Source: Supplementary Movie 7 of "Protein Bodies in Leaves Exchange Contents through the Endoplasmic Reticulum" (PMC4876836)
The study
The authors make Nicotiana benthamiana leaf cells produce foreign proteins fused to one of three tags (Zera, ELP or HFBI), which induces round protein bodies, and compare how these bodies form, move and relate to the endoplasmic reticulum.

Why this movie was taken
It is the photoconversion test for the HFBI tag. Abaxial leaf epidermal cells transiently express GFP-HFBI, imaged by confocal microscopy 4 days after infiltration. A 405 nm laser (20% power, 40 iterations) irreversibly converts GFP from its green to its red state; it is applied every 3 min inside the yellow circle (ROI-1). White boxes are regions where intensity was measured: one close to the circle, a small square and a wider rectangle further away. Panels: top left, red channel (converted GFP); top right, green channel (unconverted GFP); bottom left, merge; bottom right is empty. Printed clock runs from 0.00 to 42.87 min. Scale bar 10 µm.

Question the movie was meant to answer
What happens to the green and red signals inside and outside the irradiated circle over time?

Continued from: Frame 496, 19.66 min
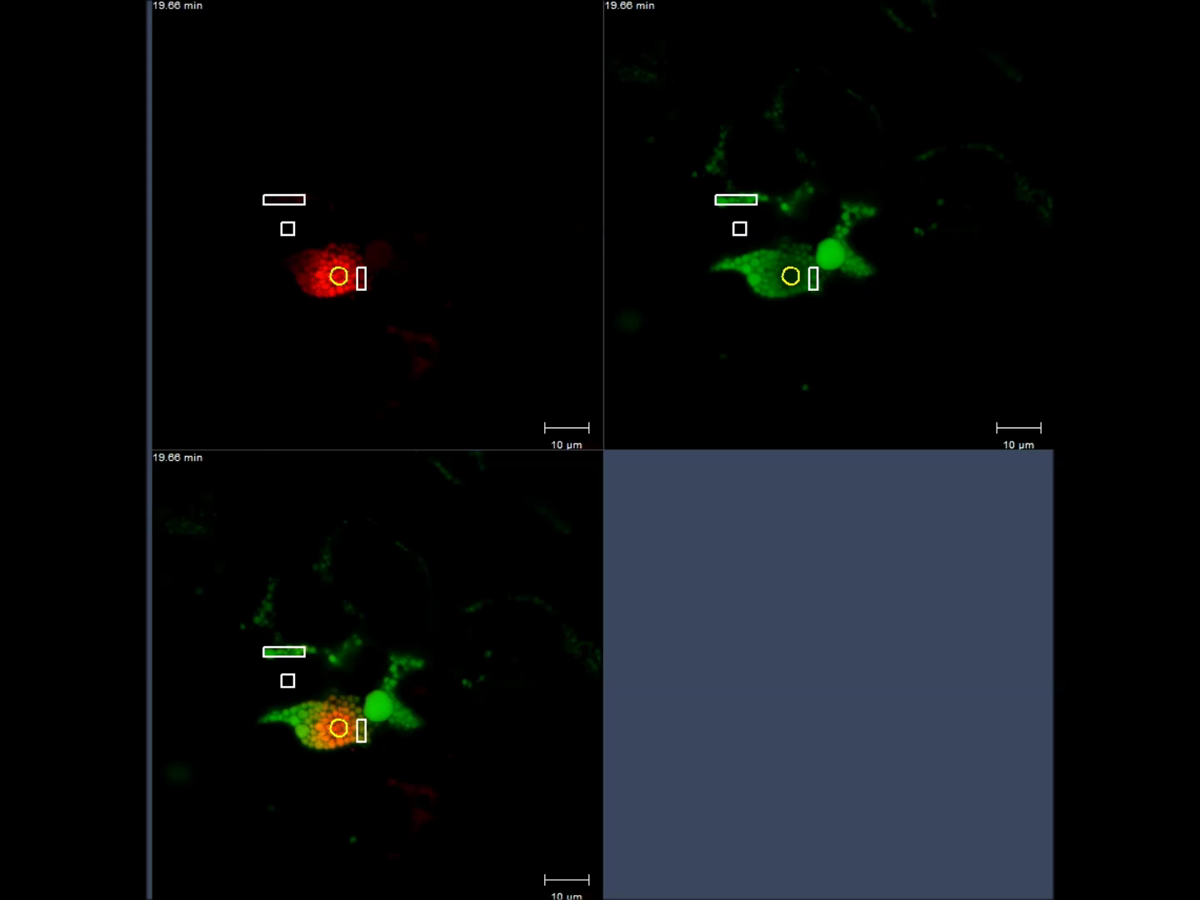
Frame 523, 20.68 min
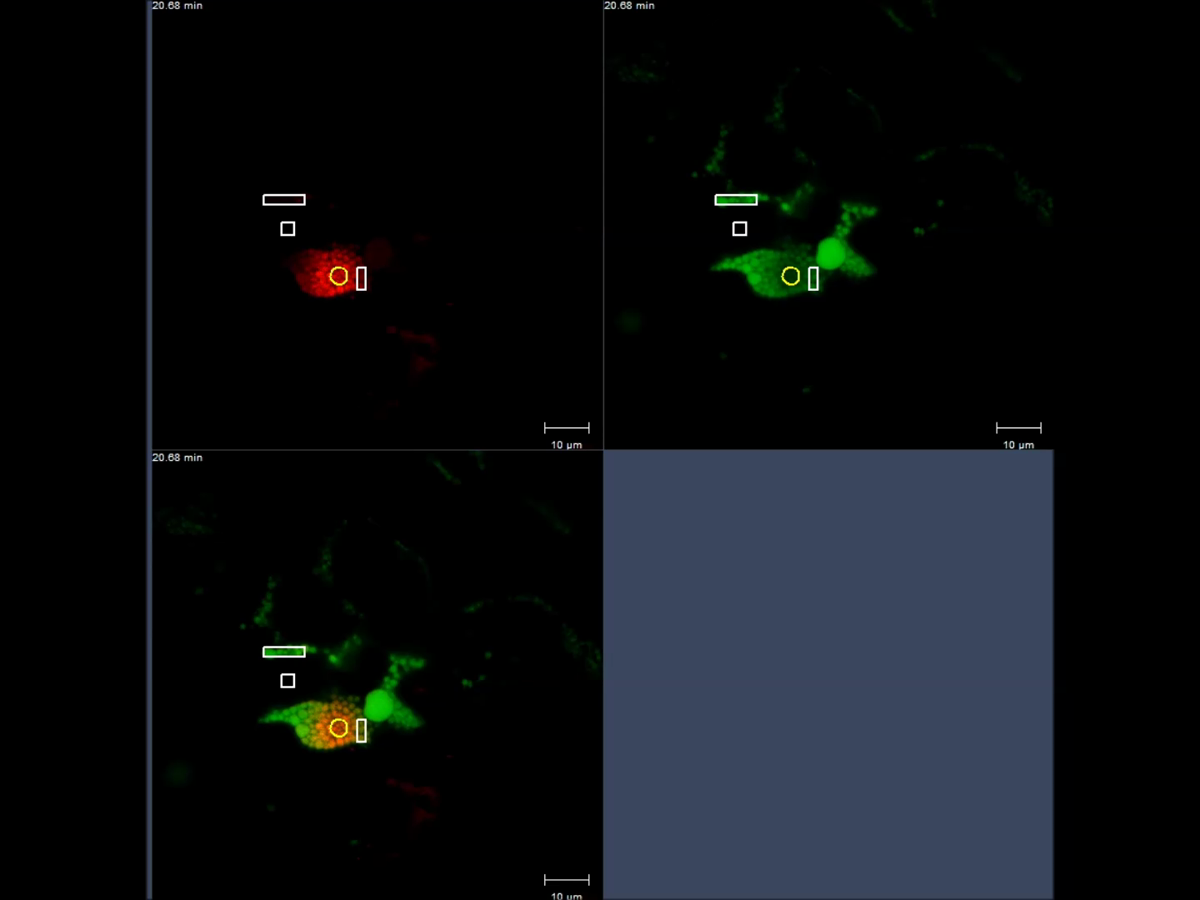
Between pulses, the bodies in the circle exchange contents: converted GFP-HFBI declines there while unconverted protein returns. Over one minute the converted signal in the circle drops by nearly a fifth and the unconverted signal rises by about a quarter. Flanking bodies lose only about a tenth of their converted signal, and those at the outer edges of the mass and in the nearby box keep theirs. A loss that is greatest at the core and vanishes outward fits protein leaving the core for its neighbours better than imaging bleach, which should take a similar fraction everywhere, though some bleaching probably contributes.

The flanking bodies do not visibly brighten, so the protein they receive does not exceed what they pass on or lose. The bodies keep their positions, and most converted protein is still in place after a minute, so exchange is slow compared with free mixing in an ER lumen, probably because HFBI self-association holds much of it.

The large sphere and the distant strand keep faint converted signal and lose a little of it. No net delivery to either can be seen in this interval.

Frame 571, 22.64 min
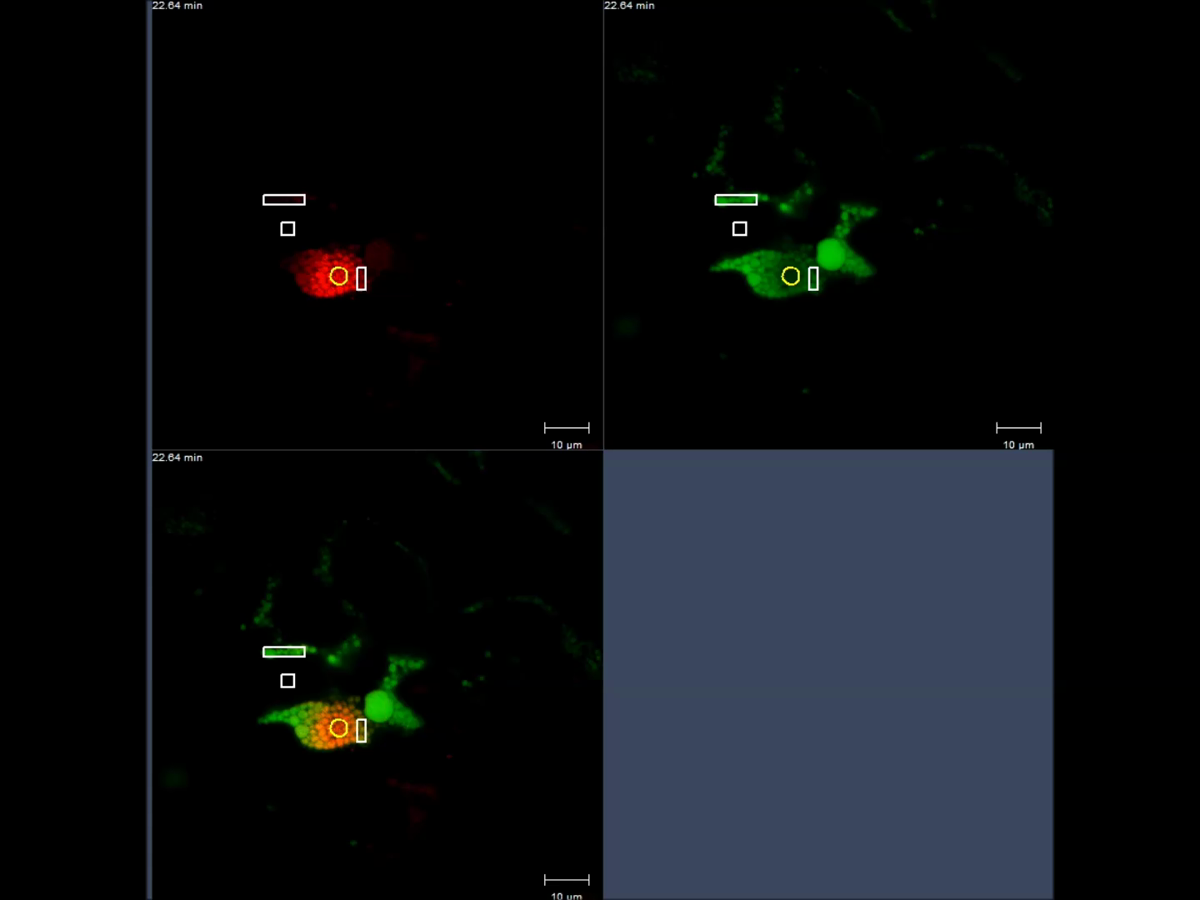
The eighth pulse refills the converted GFP-HFBI pool, and the circle goes on regaining unconverted protein both before and after it. Unconverted signal there reaches about 39% of its starting brightness before the pulse, falls to about 26%, and is already near 31% by 22.64 min. Resupply is thus visible within a minute, even though the circle never regains its original level.

Converted protein is still fading at 21.27 min, jumps by 21.61 min across core and flanks, then dims in the core by 22.64 min. The bodies stay in place, and no separate wave travels outward.

The large sphere's converted signal steps up by 21.61 min, then gains a little more over about half a minute before levelling off; the distant strand gains slightly as well. The step suits stray conversion or transfer during the pulse, while the short further rise fits delivery of protein just made. The sphere and the tip of the mass remain rich in unconverted protein, so they are not visibly drained. The nearby box does lose unconverted protein, as expected for bodies that lie closest on that side, although bodies there may also be leaving the focal plane.

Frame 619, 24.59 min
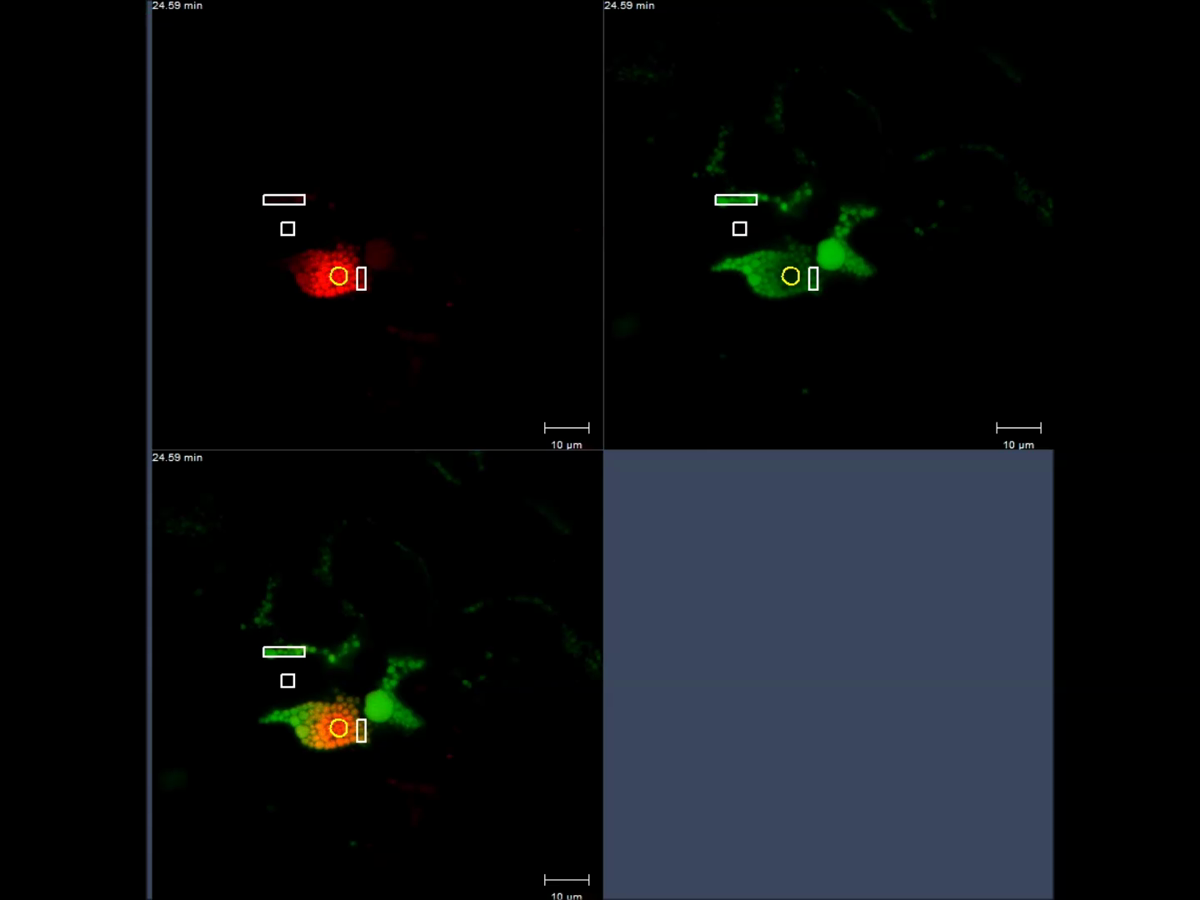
The ninth pulse converts GFP-HFBI that had partly been renewed since the last one. Unconverted signal in the circle rises from about 31 to 39% of its starting brightness before the pulse, then drops to about 25% by 24.59 min. The bodies there therefore hold newly arrived convertible protein at each pulse, not only leftovers.

Converted protein dims from 22.64 to 24.10 min, then rises sharply by 24.59 min, most strongly in and next to the circle, where neighbouring bodies merge into one bright core. The packed bodies keep their arrangement and the labelled territory its outline, so HFBI assemblies probably hold much of the protein locally while part of it exchanges through the surrounding ER or by contact.

The large sphere's converted signal declines a little between pulses and then steps up by nearly half, and the strand in the wide rectangle also gains. The steps favour stray conversion or rapid transfer during the pulse over a steady supply between pulses. The sphere, the tip of the mass and the strand remain well stocked with unconverted protein, so any exchange is small beside their reserves.

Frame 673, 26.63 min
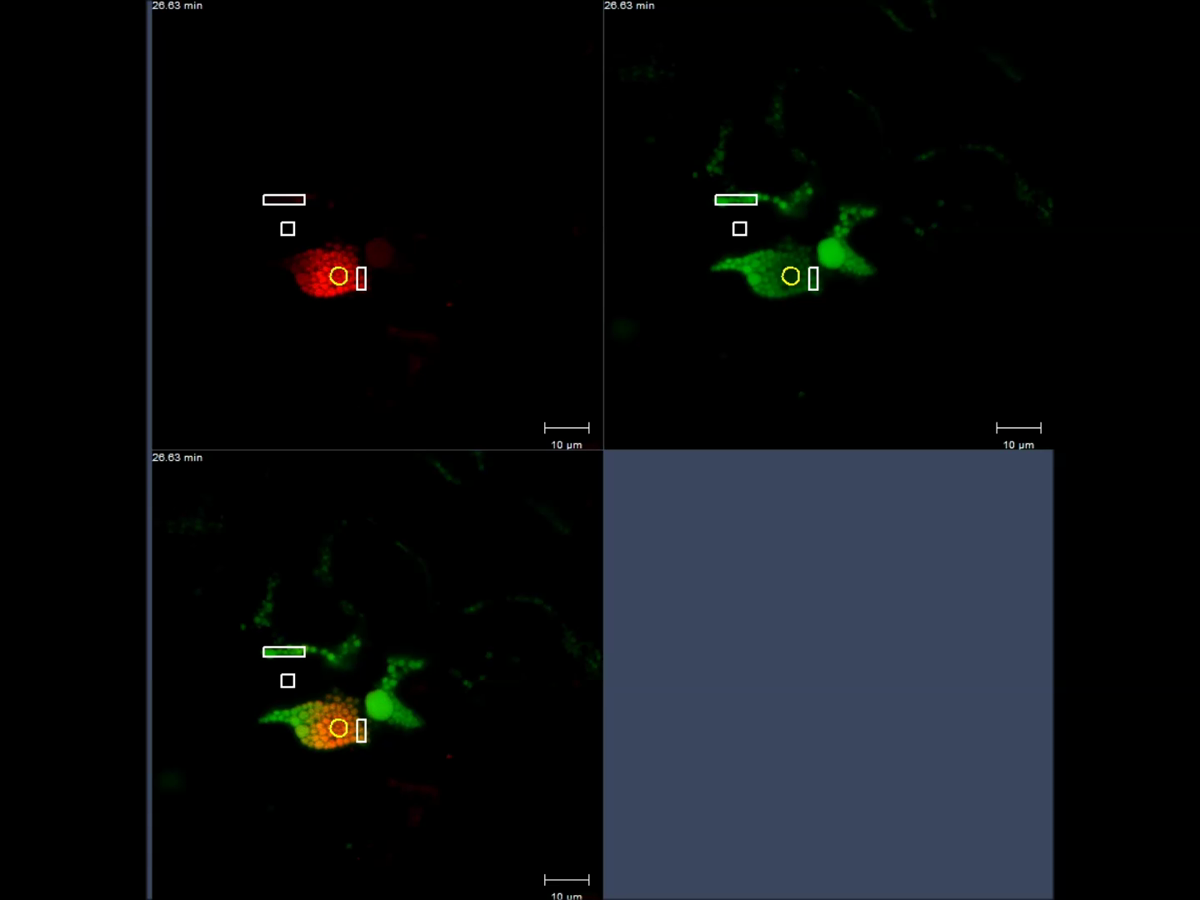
With no pulse in this interval, the bodies near the circle exchange converted GFP-HFBI for unconverted protein, and the labelled pool evens out. In two minutes the circle loses almost a quarter of its converted signal while its unconverted signal rises from about 25 to 35% of the starting brightness. Flanking bodies dim by less than a tenth, and bodies at the outer edge hardly at all. Imaging bleach should remove a similar fraction everywhere, so this pattern points to exchange with neighbouring bodies, by direct contact or through connecting ER.

Mixing is still incomplete. One larger body on the flank toward the tip stays rich in unconverted protein beside more converted neighbours and has about two thirds of their converted signal. The bodies keep their positions, so each probably holds its own store, with limited access to the others.

Bodies that bridged the mass and the large sphere are thinning out, so a darker gap opens there; they may be retracting or leaving the focal plane. The sphere's faint converted signal does not rise, and the distant strand keeps a weak signal of its own.

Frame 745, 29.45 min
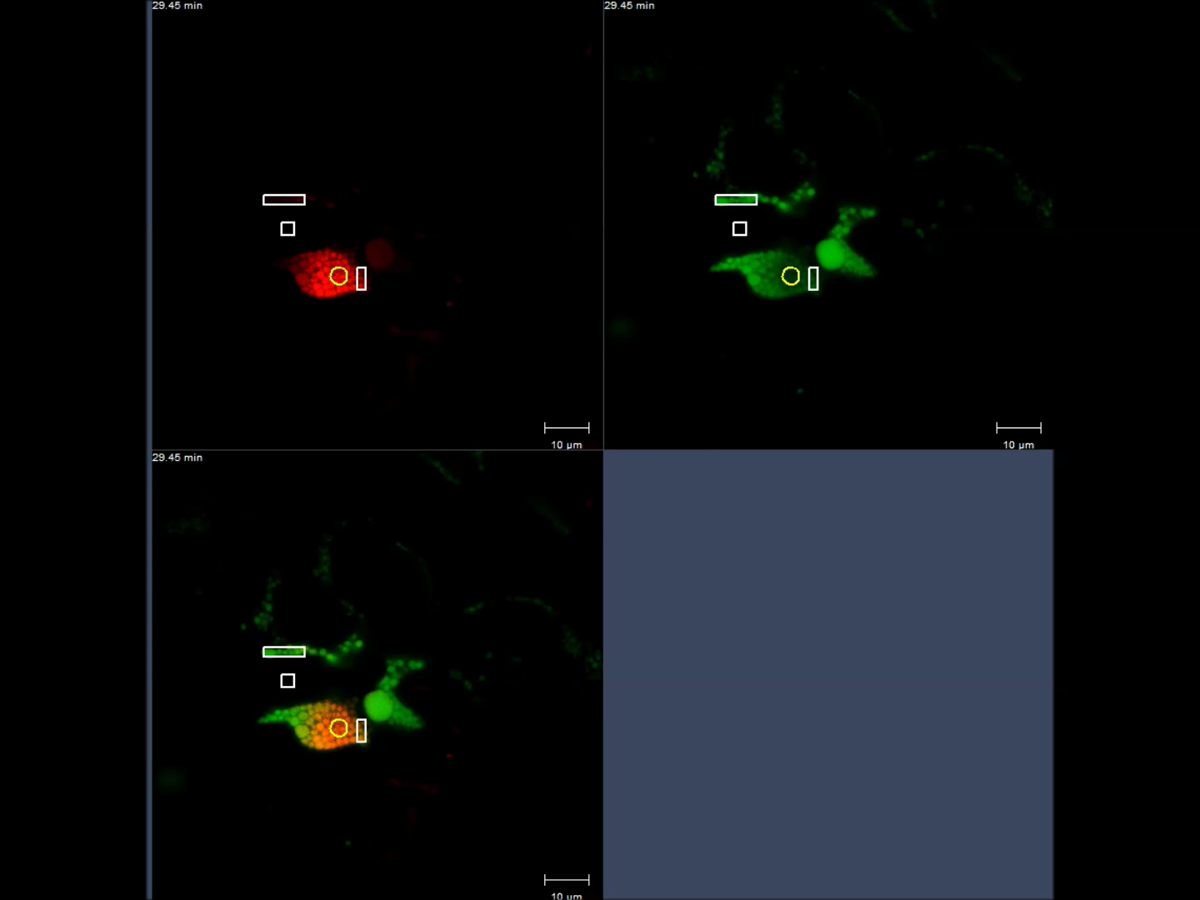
The tenth pulse replenishes converted GFP-HFBI in bodies whose unconverted supply had been renewed. Unconverted signal in the circle stands near 37% of its starting brightness before the pulse, is cut to 23% and returns to about 34% by 29.45 min, so most of the converted share is replaced within two minutes. The pool of converted protein is still declining at 27.06 min, rises by 27.55 min and looks slightly fuller across the flanks at 28.14 min, while the circle is already dimming. That brief later gain fits slow passage between neighbouring bodies, although it is small.

Bodies in the nearby box are well converted by now, at roughly half the brightness of the flank on the other side. The body on that opposite flank that had stayed rich in unconverted protein keeps gaining converted protein relative to its neighbours, so adjacent bodies approach a common mixture over many minutes.

The large sphere keeps its faint converted signal and most of its unconverted store. The distant strand carries a weak converted signal along its line. Other parts of the strand system, further away, hold unconverted protein with no converted signal, so bleed-through is unlikely.

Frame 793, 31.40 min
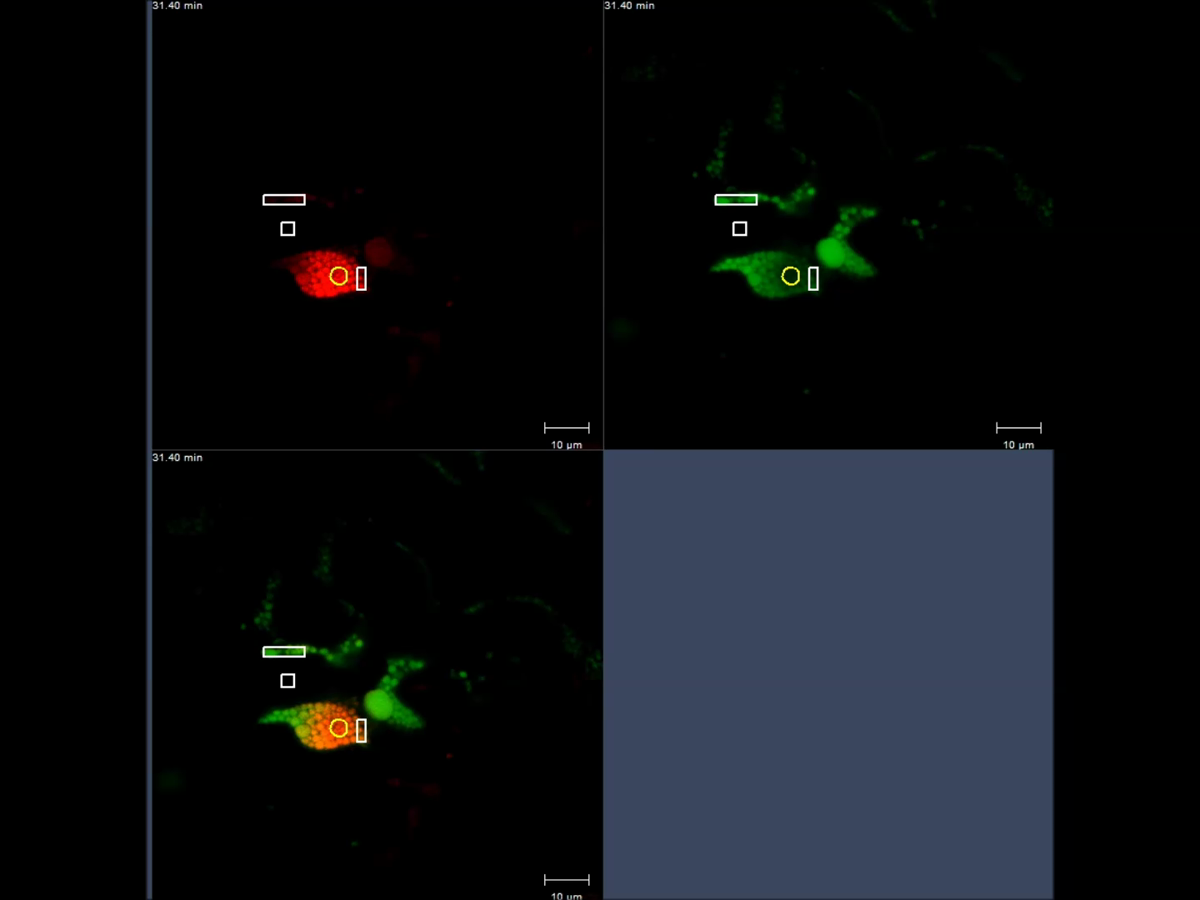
The eleventh pulse adds converted GFP-HFBI, and the circle again shows loss and return of unconverted protein. Unconverted signal there stands near 36% of its starting brightness before the pulse, drops to 23% and is at about 27% by 31.40 min. Converted protein fades a little until 30.03 min, jumps by 30.52 min in both core and flanks, then dims by 31.40 min. Most of it remains where it was converted or quickly delivered, while a smaller part exchanges.

A few unconverted bodies turn up by 30.03 min in a distant thin strand and change position, probably carried by cytoplasmic streaming, while the packed mass stays put. The cell's motility is therefore not arrested, and close packing probably immobilises the mass. The bodies in the wide rectangle also look patchier and the large sphere less cleanly round by 31.40 min, so a small focus shift may contribute.

The converted signal in the strand extends past the rectangle along the bodies to its end. Some of it could be stray conversion, but it follows one line of bodies and is absent from comparably bright bodies further off, as expected if the line is connected to the labelled mass.

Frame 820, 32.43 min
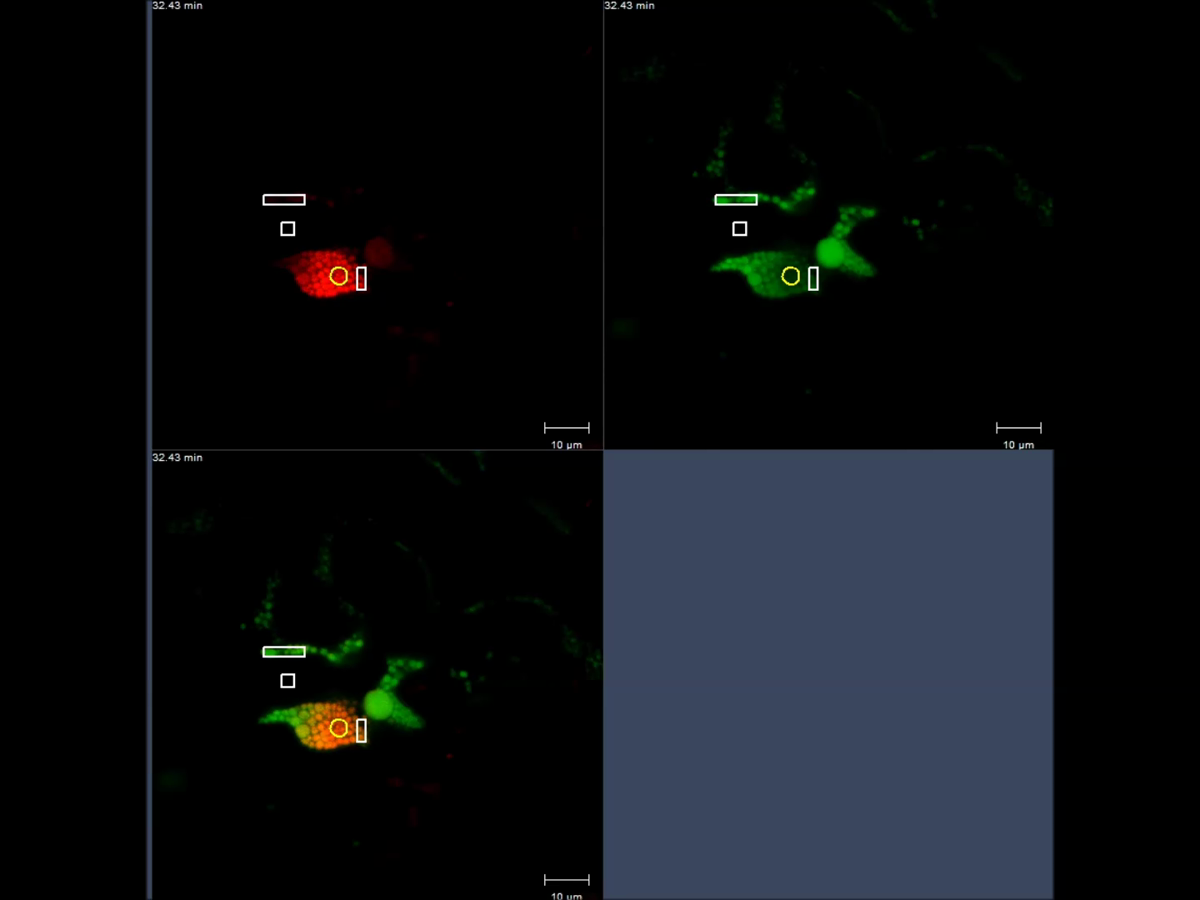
With no pulse in this interval, unconverted GFP-HFBI flows back into the circle while most bodies hold their converted load. In one minute the unconverted signal there rises by about a fifth to a quarter, and the converted signal in the circle and nearest flank falls by about 6%, with a larger drop on the side facing the nearby box. Bodies further toward the tip lose nothing. Imaging bleach may explain part of the small loss, but not the return of unconverted protein, so the irradiated bodies are probably exchanging with their neighbours at a modest rate.

The boundary with the unconverted bodies at the tip of the mass stays where it was. A pool that mixed freely through the ER should blur it within a minute, so HFBI self-association probably holds much of the protein inside each body. The paler body at the flank is still less converted than those beside it, but it now has more than four fifths of their converted signal, so neighbours are approaching each other slowly.

The large sphere, round again, keeps a fairly steady converted signal. The distant strand keeps its weak signal and gains nothing.

